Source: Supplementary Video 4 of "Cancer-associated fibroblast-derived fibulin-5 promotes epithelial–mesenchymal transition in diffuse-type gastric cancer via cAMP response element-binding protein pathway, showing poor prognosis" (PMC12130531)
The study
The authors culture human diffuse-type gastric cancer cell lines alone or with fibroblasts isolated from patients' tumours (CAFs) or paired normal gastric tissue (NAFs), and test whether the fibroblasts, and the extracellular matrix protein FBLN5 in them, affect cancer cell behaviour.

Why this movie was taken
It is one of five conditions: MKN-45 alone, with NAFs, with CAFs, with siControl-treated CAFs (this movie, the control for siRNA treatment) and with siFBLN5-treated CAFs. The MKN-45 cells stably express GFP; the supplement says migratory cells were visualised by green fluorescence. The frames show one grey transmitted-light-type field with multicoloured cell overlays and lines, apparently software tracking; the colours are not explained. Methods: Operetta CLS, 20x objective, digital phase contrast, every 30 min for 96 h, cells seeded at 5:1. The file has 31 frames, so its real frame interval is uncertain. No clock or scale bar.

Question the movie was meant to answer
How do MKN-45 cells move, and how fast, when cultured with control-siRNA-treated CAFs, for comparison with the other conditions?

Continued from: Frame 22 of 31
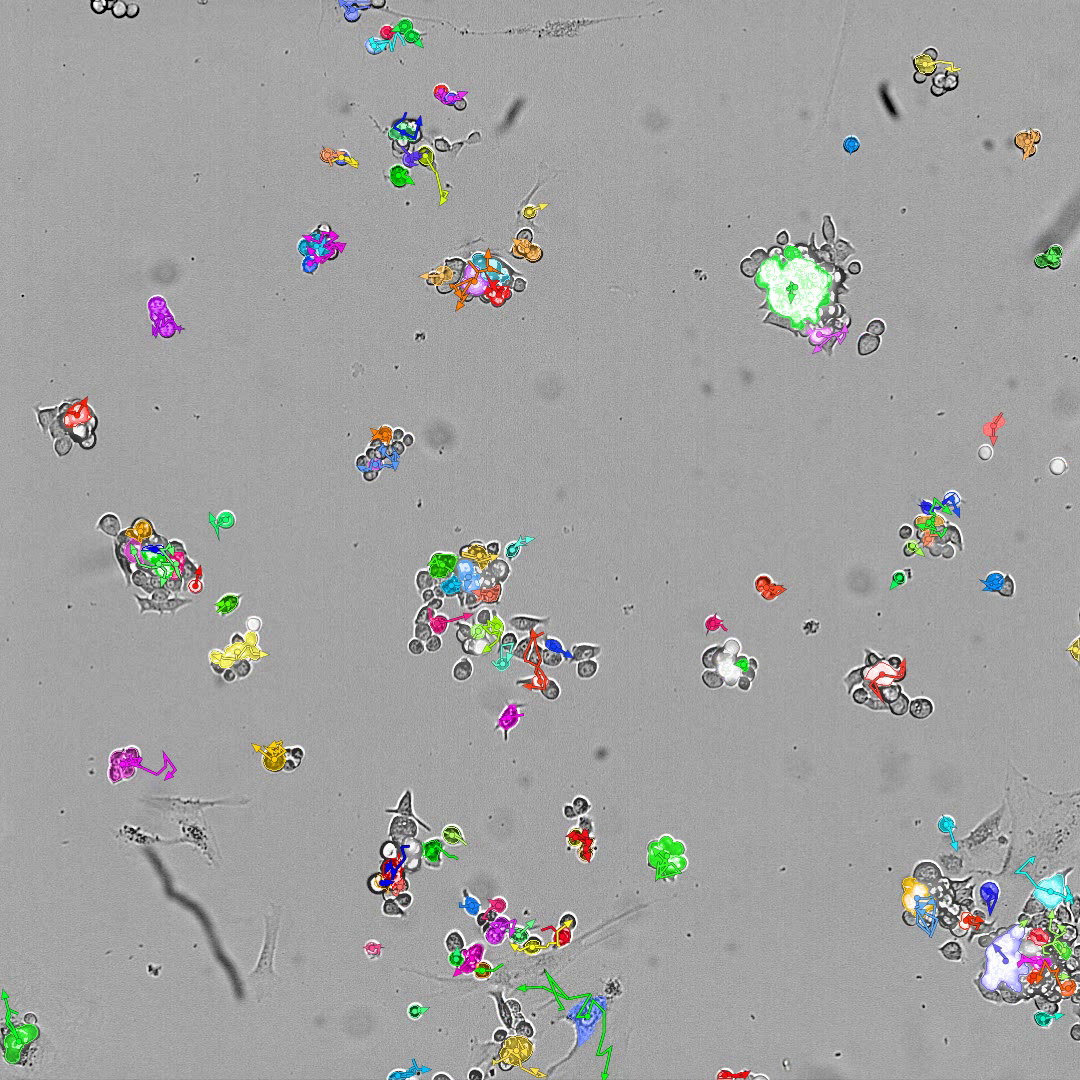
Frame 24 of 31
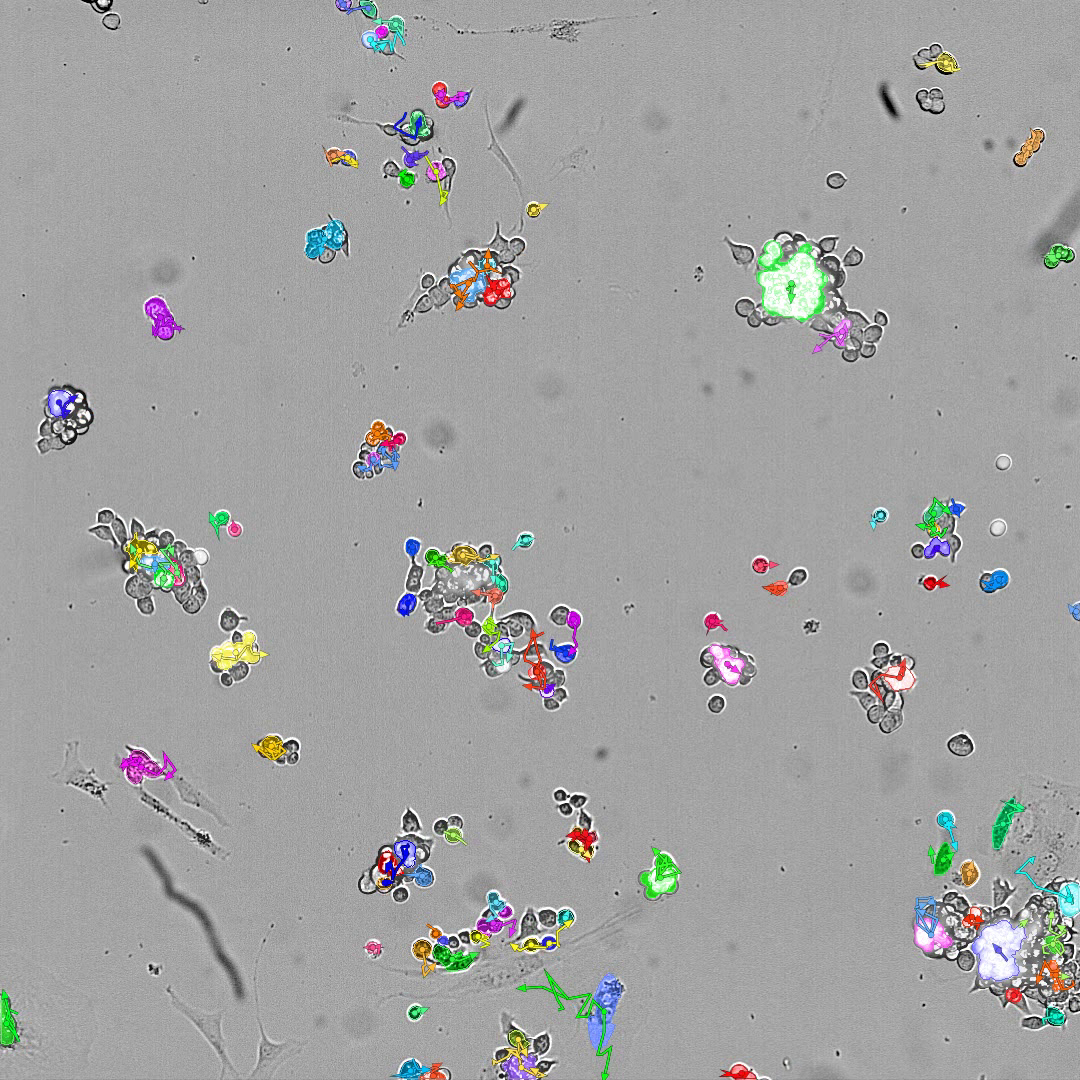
Both cell types keep moving, but the cancer cells do not simply go where the fibroblasts go. At the upper cluster, the fibroblast draws away and two slender fibroblasts then lie above it, from division or a second cell coming into view. The separated cancer group stays and rejoins its cluster, so that fibroblast probably did not hold it firmly. In the lower centre, by contrast, cancer cells now form an almost continuous row along a broad fibroblast's edge, strengthening the case for contact guidance there.

Away from visible fibroblasts, an end cell leaves the cluster below the right-hand one by nearly two of its own diameters, then moves less than one more, suggesting quick release followed by partial re-anchoring. An upper-right group splits, while the spindle below the central clusters probably rejoins them. On the left, a single becomes an adjoining pair, probably by division, and a spread cluster rounds up.

Lower-left fibroblasts separate into distinct spindles, and others further up move under the edge of a small cluster that has barely shifted until now, so it becomes another contact site. A granular spindle by the lower-right fibroblast is newly tracked; if it is a fibroblast, it adds to the contamination of cancer-cell speeds.

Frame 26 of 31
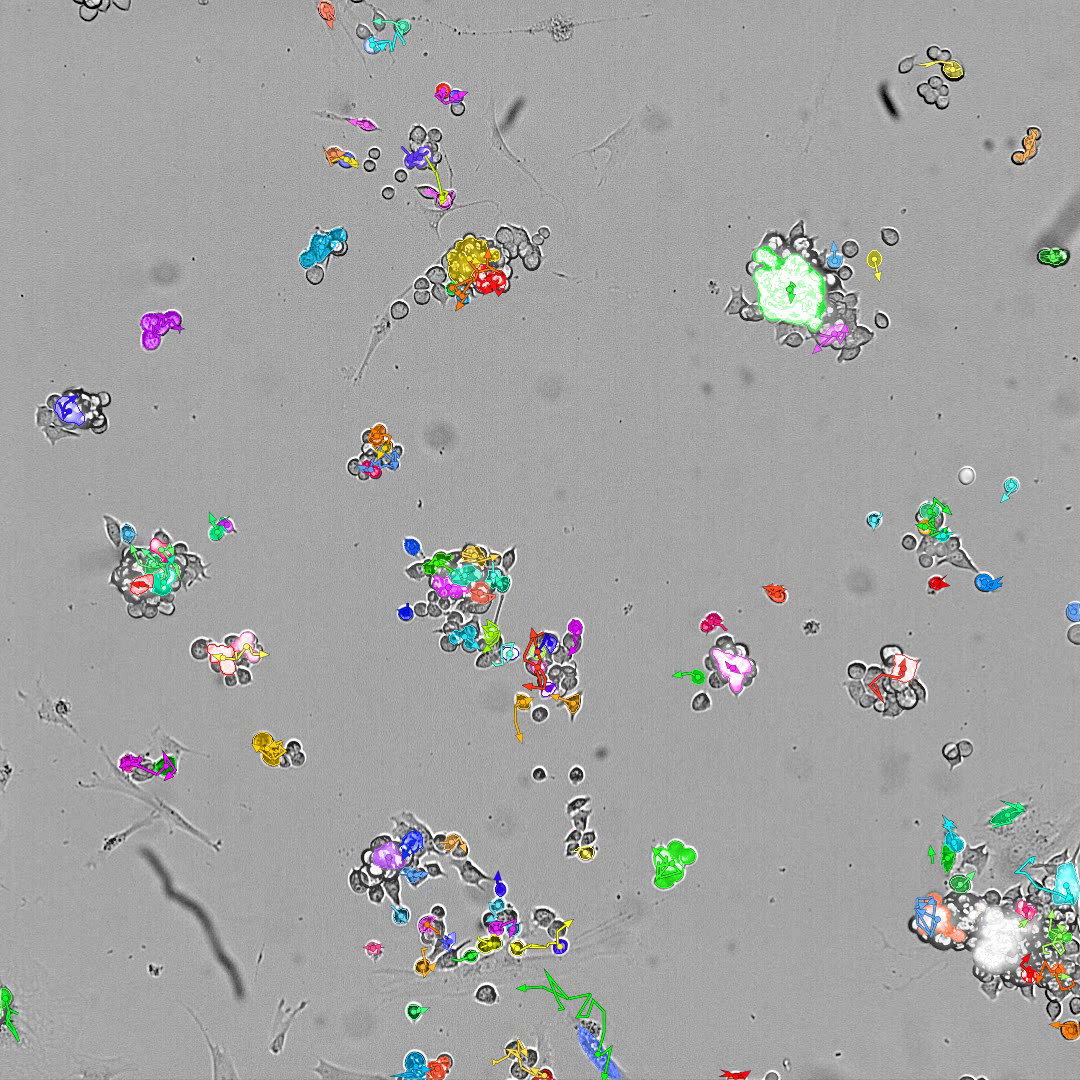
The cancer cells are dividing while their groups come apart and reconnect. The clearest sign is the large isolated cell below the right-hand cluster, which rounds up and then becomes three adjoining smaller cells, as expected when a cell loosens its adhesions for mitosis. Three products from one unusually large cell suggest a multipolar division, though a hidden neighbour or a second division between frames is possible. Further up, the cells that had lost their link to a single reach it again through a tapered cell, so such bridges can be rebuilt. Below the central clusters, two round cells leave a small group and drift apart. Two of three nearby singles to the right vanish, having detached, moved or joined others.

At the upper cluster, a fibroblast-like spindle lengthens outward with cancer cells strung along its path, consistent with pulling or contact guidance. The lower-centre row, however, breaks into smaller groups while the cluster above extends a chain toward it, so alignment along that fibroblast was temporary, which qualifies my stronger reading.

On the left, fibroblasts crowd beneath the small long-stationary cluster and its cells are drawn out into a line, probably because fibroblast traction now exceeds their hold on one another.

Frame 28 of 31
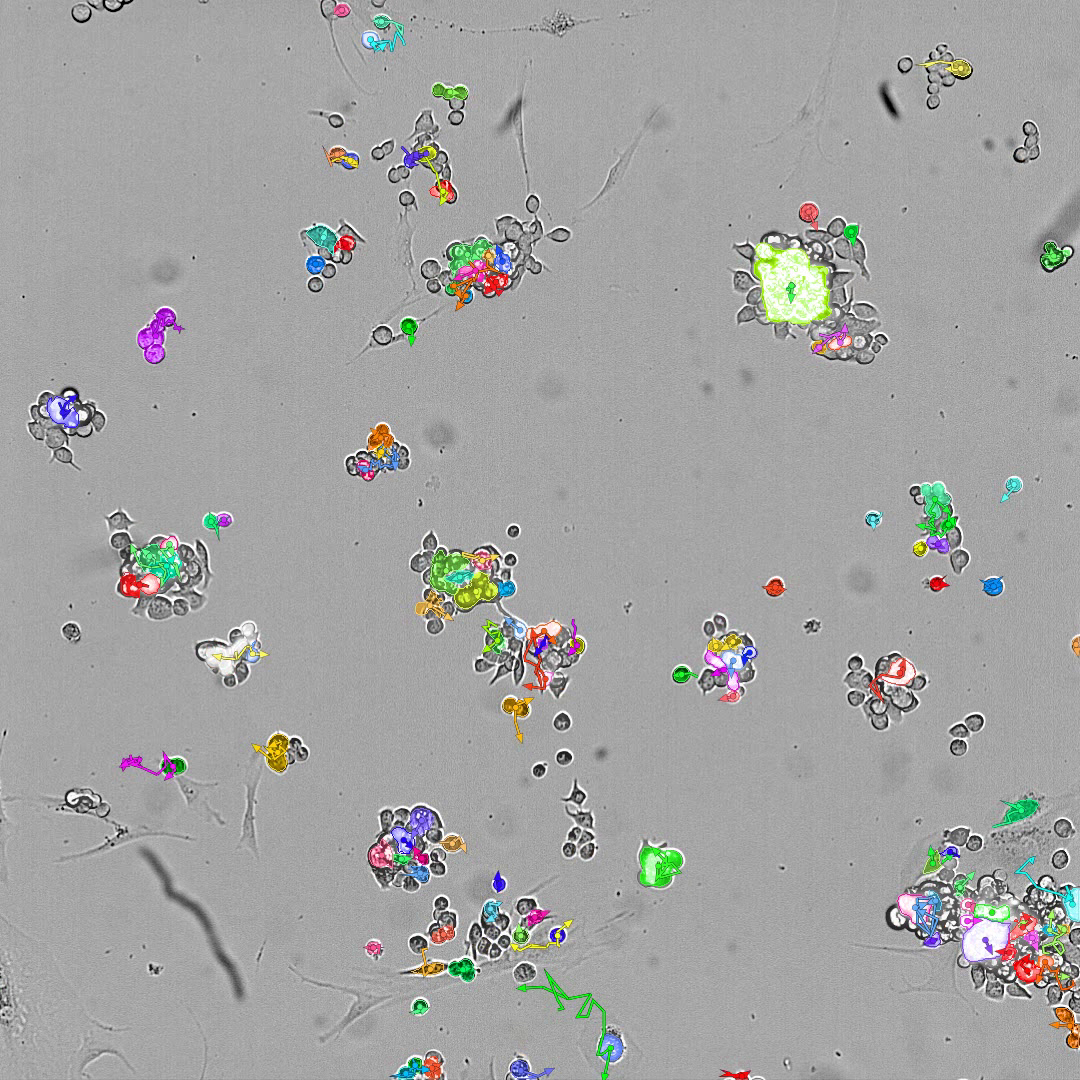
The fibroblasts now visibly carry cancer cells. On the left, several cells of the small cluster that held its place for most of the movie leave together on a moving fibroblast, about three cell diameters, while at least one cell stays at the old site. They remain a compact round group, so passive transport is more likely than crawling. In other work MKN-45 cells attached to peritoneal mesenchymal cells also moved along with them (PMC4854412). The software leaves these carried cells without an outline, so track speeds could miss this motion. Another left-hand fibroblast moves to within contact of a second small cluster that barely changes, so contact does not always displace cells promptly.

Elsewhere the cancer cells swap partners. Between the central clusters, the lower group, already tethered by a thin strand, pulls away from the upper cluster and joins its neighbour, leaving a drawn-out cell or strand across the gap, as expected if adhesion resists traction. Near the right edge, the rebuilt bridge to the single has broken again, and its cluster draws into a compact column. The lower-centre cluster likewise withdraws its chain and rounds up. Beside the largest cluster, a single spreads into a star shape; a tapered cell then lies against the cluster, probably the same cell rejoining.

Two upper fibroblasts extend thin processes toward the upper cluster, and cancer cells now stand at or near their tips, consistent with pulling or guidance.

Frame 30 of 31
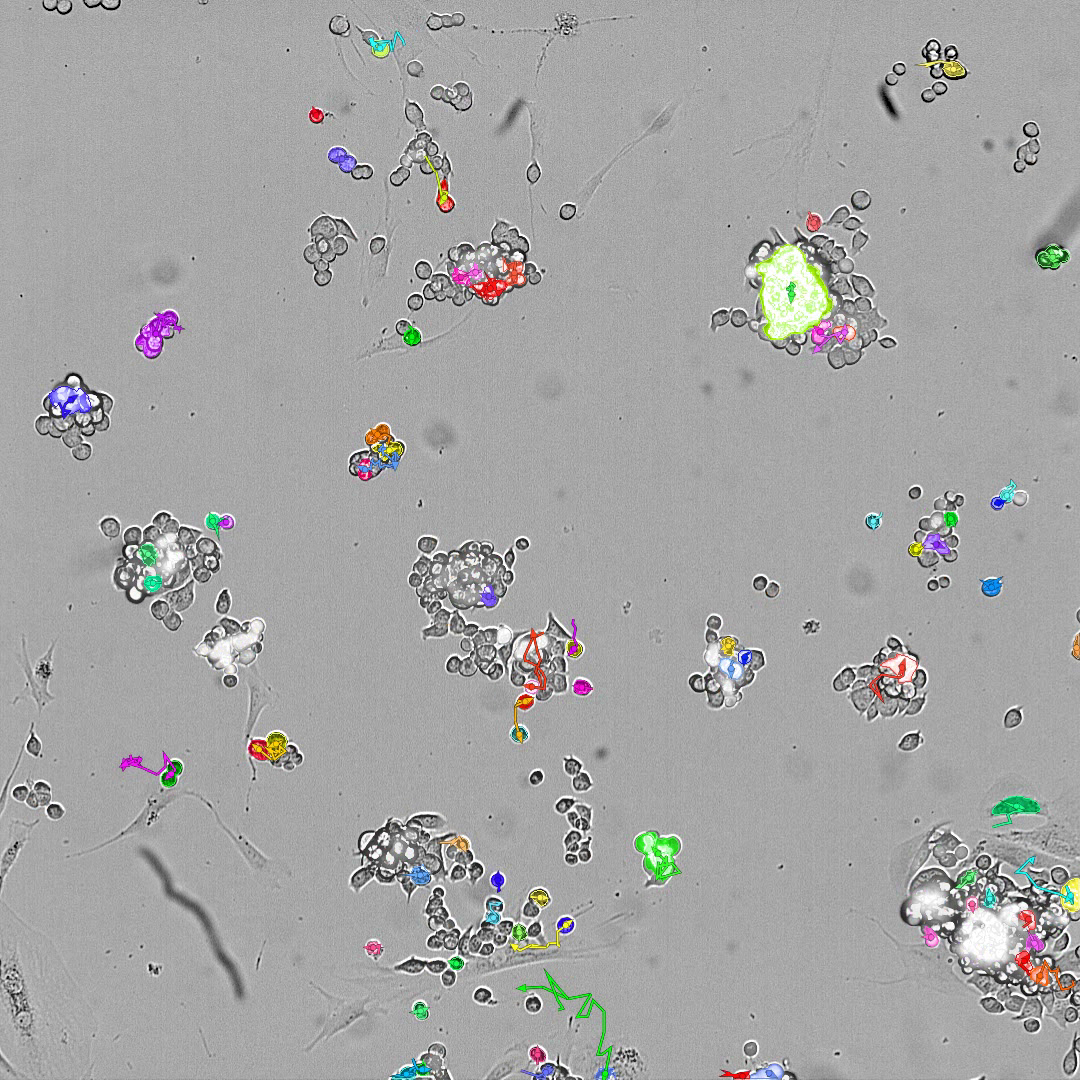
The cancer cells are moving apart after division and, near fibroblasts, along their processes. The progeny of the large cell I described below the right-hand cluster have left one another: two are now separate tapered cells, one lying further out and one shifted toward the neighbouring cluster, and the third is no longer seen apart, so it may have joined that cluster. Daughters therefore need not stay bound together. Two other singles nearby become pairs, probably by division.

At the upper cluster, a cancer cell slides progressively along a fibroblast process, away from the cluster. Another shifts step by step down beside a second fibroblast, which favours contact guidance, though pulling by the fibroblast fits too. On the far left, the group carried off by a fibroblast travels a further two to three cell diameters, then stops and rounds up beside other fibroblasts. The cell it left behind becomes a pair, probably by division.

Reconnection continues elsewhere. The stretched strand between the central clusters is gone as rounder cells nearly close the gap, and the lower-centre cluster loosens again. A left-hand fibroblast lies along the second small cluster, which stays intact. Fibroblast contact therefore moves some groups and spares others, perhaps depending on how firmly the cells grip the fibroblast, the dish and one another.

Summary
MKN-45 cells grow as loosely cohesive clusters on a substrate they grip only briefly, while CAFs crawl, spread and rearrange around them. In frame 1 most cancer cells are round singles or small clusters, and few fibroblasts are visible. By frame 5 tapered cells point out from cluster edges, but many have rounded up by frame 9. Through frames 13–26 cells repeatedly leave, bridge between and rejoin clusters, probably as traction competes with cell-cell adhesion. Meanwhile clusters enlarge by apparent division and merging, and the largest stays nearly in place. The area occupied by cells, mostly cancer cells, rises about 3.5-fold from frame 1 to 30.

Fibroblasts become more numerous or more visible, especially from frame 19, and extend long processes. Beside them a chain is drawn out and torn (frames 5–7), single cells apparently ride off (frames 11–13), cancer groups separate (frames 16–19), line up along a fibroblast edge (frame 24) and shift along processes (frames 28–30). The clearest case is on the left: a small cluster stationary for most of the movie is pulled out by fibroblasts (frames 25–26), and several of its cells are carried about five cell diameters (frames 26–29). Yet clusters without visible fibroblasts also loosen, and another small cluster touched by a fibroblast stays intact. Growth, cohesion and local dispersal thus coexist. Frame 31 repeats frame 30.

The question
The movie answers the question partly. MKN-45 cells mostly make short, reversible excursions: they taper, detach, round up and rejoin, and most groups remain near their starting place. The larger moves occur largely beside fibroblasts, by passive carriage or contact guidance. Similarly, MKN-45 cells elsewhere moved little alone but travelled attached to peritoneal mesenchymal cells (PMC4854412). In the paper's MKN-45-alone movie edge cells also taper, but no detected cell area ends more than about four cell diameters from a starting cell, against about 8% here and 4% with siFBLN5-treated CAFs. These are single fields with different starting layouts, and some fibroblast area is included, so they suggest an effect of fibroblasts but cannot establish one of FBLN5.

How fast they move cannot be determined, because there is no scale or reliable interval. At 30 min per frame the growth would mean doubling about every 8 h, implausibly fast, so frames were probably skipped; an even spread over 96 h would put them about 3 h apart. Tracks include later positions, identities break, outlines regroup, the carried left group is unoutlined in frames 27–28, and the longest track belongs to a fibroblast-like body. GFP is not separately identifiable here.

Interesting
Contact with a fibroblast has different outcomes: one left cluster is pulled apart and partly carried away (frames 25–29), while its neighbour stays intact (frames 28–30). Fibroblast state, grip between the two cell types or local matrix may decide this. I am confident of the difference, but not of its cause. Labelling both cell types, imaging fibronectin and FBLN5, and inhibiting integrins, cadherins or fibroblast contractility would test it.

Some clusters become dense mounds. In frame 30 the upper central cluster, mostly free of overlay there, shows overlapping cells with bright, lens-like centres, and its rim still carries loose cells. The cells may be piling up, with adhesion stronger inside than at the edge. Multilayering is likely but not proven, and much of the brightness of the largest cluster is software fill. Confocal imaging with E-cadherin, proliferation and death markers would help.

Some singles hardly move or multiply, including one left of the lower-centre cells from frame 13 to 30, while others divide and their progeny separate. One large isolated cell apparently yields three (frames 25–26), a possible multipolar division. The still cells could be quiescent, poorly attached or dying. I am fairly sure of the immobility but unsure of viability. Live-cell cycle and death reporters, with lineage tracking, would separate these.

